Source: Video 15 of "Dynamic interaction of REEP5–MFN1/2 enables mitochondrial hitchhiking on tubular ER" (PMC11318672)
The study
The authors study contacts between the endoplasmic reticulum (ER) and mitochondria in cultured mammalian cells, focusing on the ER tubule-shaping protein REEP5 and the mitochondrial proteins Mitofusin 1 and 2 (MFN1/2), and test what these proteins do for mitochondria.

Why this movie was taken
To examine the mitochondrial network when REEP5 and MFN1 are forced to stay bound. Live U2OS cells express FRB-mEmerald-REEP5, FKBP-HaloTag-MFN1 and mito-RFP; rapamycin links the FRB and FKBP tags irreversibly. Only mito-RFP, which labels mitochondria, is shown (gray). Left: cell given DMSO (control). Right: cell given 20 nM rapamycin. Dashed boxes, the same size in both cells, mark the subregion bleached repeatedly with a 405 nm laser, one round after each captured frame. Laser-scanning confocal, one frame every 0.9 s; printed clock 0 to 17.10 s. Scale bars 5 µm according to the video caption.

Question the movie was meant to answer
During repeated bleaching of one subregion, what happens to the mito-RFP signal inside and outside the box over time, and does it differ between the DMSO and rapamycin cells?

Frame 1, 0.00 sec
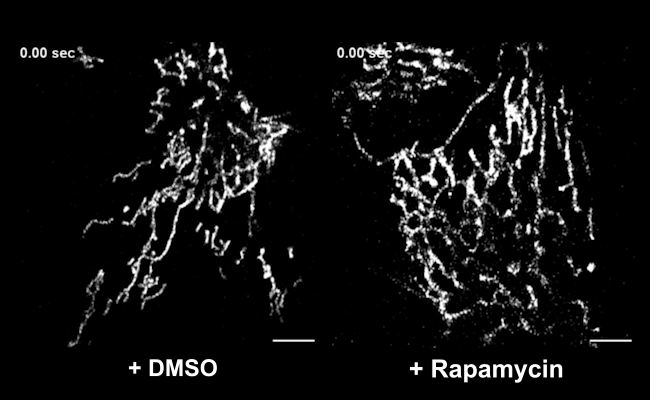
These U2OS cells carry mitochondria whose shape reflects a balance between fusion and division. From other work, MFN1/2 join outer membranes, OPA1 joins inner membranes, and DRP1 divides mitochondria, often where ER tubules wrap them. REEP5 helps curve those ER tubules, so locking it to MFN1 with rapamycin should hold the ER against mitochondria, and may change how the network connects or moves.

The coming test is of continuity. Mito-RFP, probably in the matrix, can diffuse only as far as the inner membrane compartment is unbroken. Repeated bleaching of one region should therefore drain mitochondria that share a lumen with it and spare separate neighbours, even touching ones.

No bleaching effect is evident yet, so this is the baseline. The DMSO cell holds a mixed population: long threads reaching outward from a crowded region, plus many short, apparently isolated rods. The rapamycin cell already has a more mesh-like arrangement, with branches, closed rings and long parallel tubules, and one thin tubule spans the gap between two mitochondrial clusters. That suggests greater connectivity, but one cell per condition cannot establish it. Touching tubules can mimic junctions, and a thin optical section can make a continuous tubule look broken, so only the spread of signal loss can separate these possibilities.

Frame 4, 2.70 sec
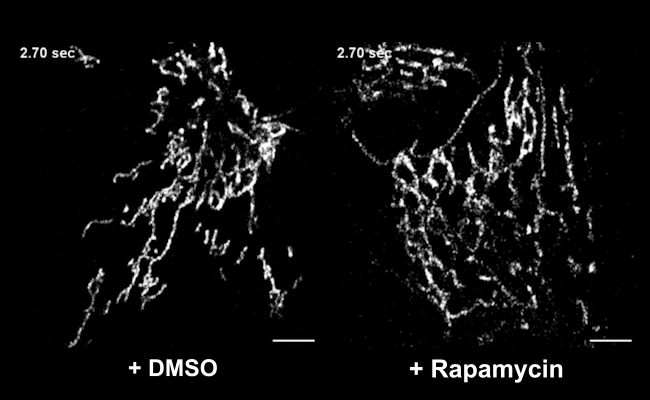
The rapamycin cell's mitochondria lose about a fifth of their mito-RFP signal, while the DMSO cell's threads and rods stay as bright as before. The loss is fastest in the first 0.9 s and already slowing, and it runs across the whole field: the mesh of branches and rings, the long parallel tubules and the separate cluster across the gap all fall by a similar share. Thin mitochondria suffer most to the eye, so the bridging tubule weakens and the faint outermost tubule nearly disappears.

A bleached sink should drain the mitochondria joined to it first and spare separate ones. Here nothing is spared and no dark patch exists, so this fading is not evidence of a shared lumen. More probably the scanning laser bleaches mito-RFP or drives some of it into a dark state, or this cell settles slightly in focus. I cannot tell these apart.

The branches and long tubules keep their layout, so the mitochondria did not need to move, divide or fuse to dim. The test of continuity has still to begin; what matters is that the rapamycin cell starts it on a falling baseline and the DMSO cell on a flat one.

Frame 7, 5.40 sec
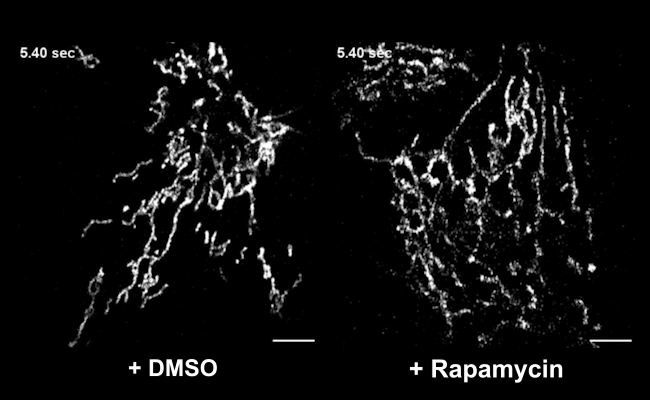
The rapamycin cell's general fading slows to a few per cent, and what changes now is local. The ring in the middle of the cell loses its outline and the tubule along the lower edge breaks into fragments, each dimming by roughly a fifth, while the looped cluster near the top hardly changes. The bridging tubule behaves unevenly too: its upper part brightens while its lower part stays dim.

This patchiness could look like a connected matrix draining, but there is no dark region for mito-RFP to drain into, and parts of one tubule change in opposite directions. Thin tubules dipping out of the optical section explain it better, and the fine specks lying between the fading tubules fit that. If so, these segments should be able to come back.

The thin tubule at the cell's left edge shifts and bends from a smooth arc into a sharper angle, so mitochondria here remain mobile despite the forced link to the ER. From other work, mitochondria are moved and held by microtubule motors and by ER contacts; this movie labels neither.

The DMSO cell's threads and rods barely change.

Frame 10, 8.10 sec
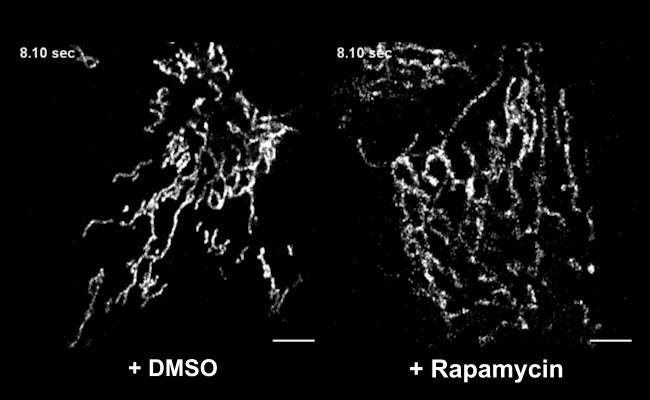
The rapamycin cell's mitochondria stop losing mito-RFP overall: their summed signal is the same at 8.10 s as at 5.40 s. Some segments that had dimmed return, including part of the central ring and, briefly, the lower-edge tubule. Drained matrix would not refill so readily, so those earlier gaps were probably tubules leaving the optical section. In the last frame the looped cluster and the long tubule beside it look thinner and grainier, but the cluster loses only a few per cent, as expected from a slight focus change.

The network also rearranges. Between 5.40 and 6.30 s the curved tubule linking the base of the looped cluster to the central mesh breaks up, and the cluster's lower end then lies beside a neighbouring descending tubule. Sliding, tilting out of focus or division could each explain this, and contact alone does not show fusion. Such movement makes the brightness of any single tubule an imperfect measure of its matrix content.

The DMSO cell's threads and rods remain as bright as at the start. Both cells therefore now have nearly steady signal, a usable baseline for judging later loss.

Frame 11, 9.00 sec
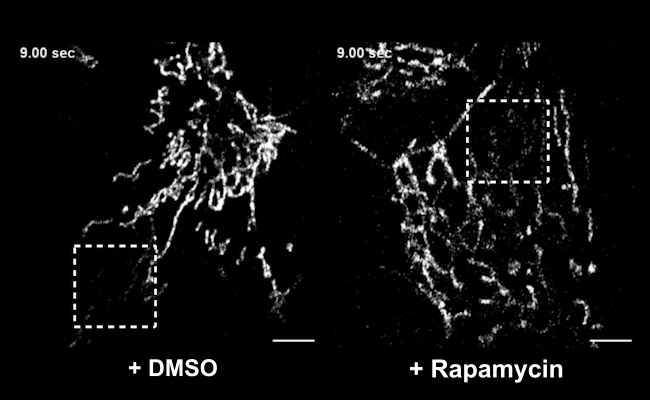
The first bleaching round destroys mito-RFP in both cells: the boxes, about 10 µm wide, appear, and within one frame the mitochondria inside fall to about a fifth of their signal. In the rapamycin cell this takes the looped cluster; in the DMSO cell, the outer threads.

Loss already crosses the box edges in both cells, and it follows particular mitochondria. In the DMSO cell, the thin thread linking the crowded network to the boxed threads drops to well under half its signal over 4 µm outside the box, while a thicker thread running beside it into the same box stays bright. Laser spill should have hit both, so the linking thread probably shares its matrix with the bleached part and exchanges fast. In the rapamycin cell, tubules above the box lose about two thirds and those below about a quarter, while the bright tubule to its right and the mesh to its left persist.

This speed is plausible: in other cells, photoactivated matrix GFP spreads through its whole compartment within about 2 s (PMC3981180). Spill could still dim the nearest segments directly. The ring beside the bridging tubule now looks like an open hook, probably through movement or tilt. One round cannot yet show which network is better connected.

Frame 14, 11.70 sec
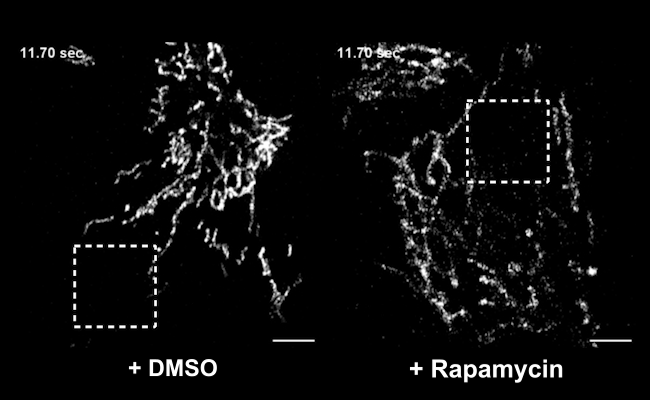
Mitochondria in the rapamycin cell now lose mito-RFP well beyond the bleached box. Over successive rounds the tubules below it fade to scattered specks, down to about a third or less of their signal as far as 6 µm away, and the bridging tubule that passes the box's upper corner dims, its upper part by half in a single round. The left mesh weakens too, in order of distance: the branches within 3 µm of the box drop to about two thirds, those farther out less. The long tubule just right of the box, the cluster across the gap and the mitochondria far below keep their signal, so neither general imaging loss nor laser spill explains this pattern. Matrix mito-RFP is probably diffusing through shared lumens into the box and being destroyed there, round after round.

The DMSO cell drains as well. The last signal in its box disappears, the linking thread is almost gone, and the thick thread entering the box dims back toward the cell centre over about 5 µm. Its crowded centre is unchanged and the separate rods nearly so. Only a few threads enter this peripheral box, so a smaller part of the cell can drain whatever its connectivity.

The rapamycin cell's open hook curls inward again, so its mitochondria remain mobile.

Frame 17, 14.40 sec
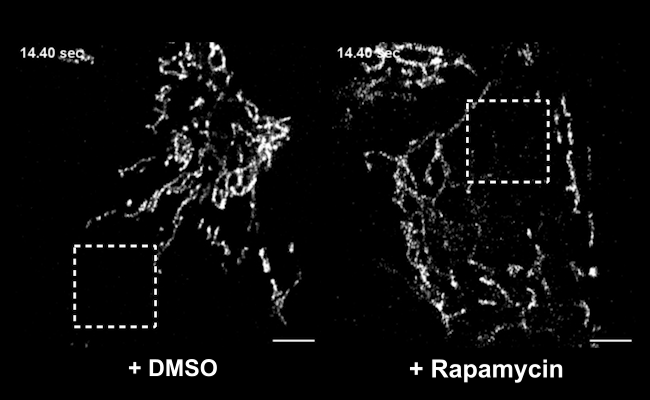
The rapamycin cell's mitochondria now divide more clearly into drained and spared compartments. Below the box, faint tubule remnants reappear briefly, then fade to specks, leaving a zone at least 6 µm deep with little signal. The left mesh keeps draining from the box outward: branches within 3 µm fall below half, those at 3 to 6 µm to about 60%, and those beyond change little. The bridging tubule is still traceable but now has about half its signal, so it too is probably being emptied. A short rod within the drained zone, the tubules beyond it and the long tubule right of the box keep their mito-RFP. Forced REEP5-MFN1 binding has therefore not made every mitochondrion one freely mixing compartment. In other cells, mitochondria that look fused can likewise fail to exchange matrix protein (PMC3981180).

Between 12.60 and 14.40 s the short rod just outside the box's right edge pinches into two rounded pieces. A dark gap in the matrix signal could mean constriction, division or tilt; stress from the nearby 405 nm light is possible.

In the DMSO cell, the last signal beside the box fades, the outer thread above it breaks into patches at half its signal, and the edge of the network where the linking thread had joined drops by about a third. Most of the crowded centre holds.

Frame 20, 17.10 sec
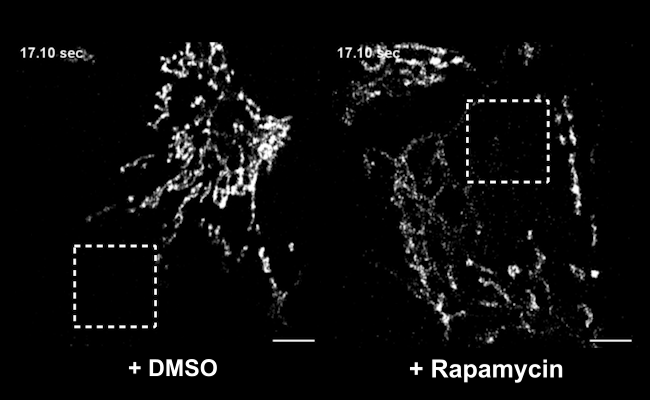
Mito-RFP loss in the rapamycin cell now runs deep into the left mesh. Branches within 3 µm of the box keep about a third of their signal, those at 3 to 6 µm less than half and those at 6 to 9 µm about two thirds, while the lower mesh is nearly intact. The bridging tubule fades until barely traceable. This graded front strengthens the case for drainage through shared lumens, although a sudden extra drop in the last frame probably includes a focus shift. The long tubule right beside the box, the cluster across the gap and the mitochondria far below stay bright, so their matrices are probably separate or only slowly connected.

In the DMSO cell, the threads entering the box keep about half their signal at 3 to 6 µm but nearly all beyond 6 µm, and the outer thread almost vanishes. Isolated rods and a distant branched mitochondrion also dim, so focus or imaging loss contributes. The crowded centre stays bright but looks more beaded.

Loss outside the box is therefore larger with forced REEP5-MFN1 binding and reaches farther along the draining tubules, consistent with greater matrix continuity, perhaps through fusion at ER contacts, where MFN1 acts in other cells (PMC9725753). Yet averaged over all mitochondria at a given distance the two cells lose similar amounts. No fusion is visible, and one cell each with differently placed boxes cannot prove it.

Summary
Mitochondria form tubules whose connectivity depends on fusion and division. Mito-RFP, probably in the matrix, can diffuse only where the inner compartment is continuous, so repeated local bleaching should drain connected mitochondria and spare separate ones.

Before bleaching (0 to 8.1 s), the DMSO cell held a crowded centre, long threads and separate rods at steady brightness. The rapamycin cell held a branched mesh, rings and long parallel tubules; its whole field lost about a quarter of its signal, mostly in the first 2 s, then levelled off by about 5 s. That loss touched separate mitochondria equally, so it was not drainage.

At 9.00 s the boxes appeared and mitochondria inside them fell to about a fifth in both cells. In the same frame a DMSO thread linking the network to the box emptied over 4 µm while its neighbour stayed bright. By 11.70 s, tubules below the rapamycin cell's box had faded over about 6 µm and its left mesh had begun to fade nearest the box. By 17.10 s the bridging tubule was barely traceable and the left mesh was weak in order of distance, yet the long tubule right of the box and mitochondria far below stayed bright. In the DMSO cell, loss was mainly in threads entering or close to the box and the network edge they joined; the centre stayed bright.

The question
Inside the box, mito-RFP falls to about 18% at 9.00 s and under 10% one frame later, and stays there, in both cells. Outside it, the rapamycin cell ends with about 20 to 25% less signal than just before bleaching and the DMSO cell with about 10% less. Along the tubules that drain, loss is clear at 6 to 9 µm in the rapamycin cell (about half to two thirds left), whereas the DMSO threads are nearly intact there. This fits greater matrix continuity when REEP5 and MFN1 are held together.

The movie answers partly. The rapamycin cell's box covers a dense region and the control's only peripheral threads; averaged over all mitochondria at equal distance, the two cells lose similar amounts; and each condition has one cell. Bright survivors show that the network is not fully continuous. In a companion movie with MFN2 in place of MFN1, the rapamycin cell had no early dimming, lost about half its signal outside the box and kept separate mitochondria bright, while its DMSO cell kept its signal. That supports the direction of the effect, but with MFN2 and again with differently placed boxes.

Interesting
First, the long tubule just right of the rapamycin cell's box keeps its signal while more distant mitochondria fade. Closeness therefore does not ensure matrix exchange, even with forced REEP5-MFN1 binding. I am fairly confident; photoactivating matrix GFP in that tubule, with an outer-membrane marker, would test its separation.

Second, mitochondria drain at different speeds. The DMSO linking thread empties within 0.9 s, tubules below the rapamycin cell's box within about 3 s, and the left mesh over 8 s from the box outward. Narrow or intermittent connections could slow the mesh, as could its larger volume. Confidence is moderate, because focus contributes to the last frame. Bleaching on either side of single bridges, with fast volumetric imaging, could measure exchange.

Third, mitochondria change shape after bleaching starts: a short rod beside the rapamycin cell's box splits into two rounded pieces by 14.40 s, and the DMSO cell's centre becomes more beaded by 17.10 s. This could be light-induced constriction or early stress. Confidence is low to moderate, because focus can mimic it and the companion DMSO cell shows no measurable beading. Imaging membrane potential and an outer-membrane marker, with and without 405 nm light, would distinguish these.

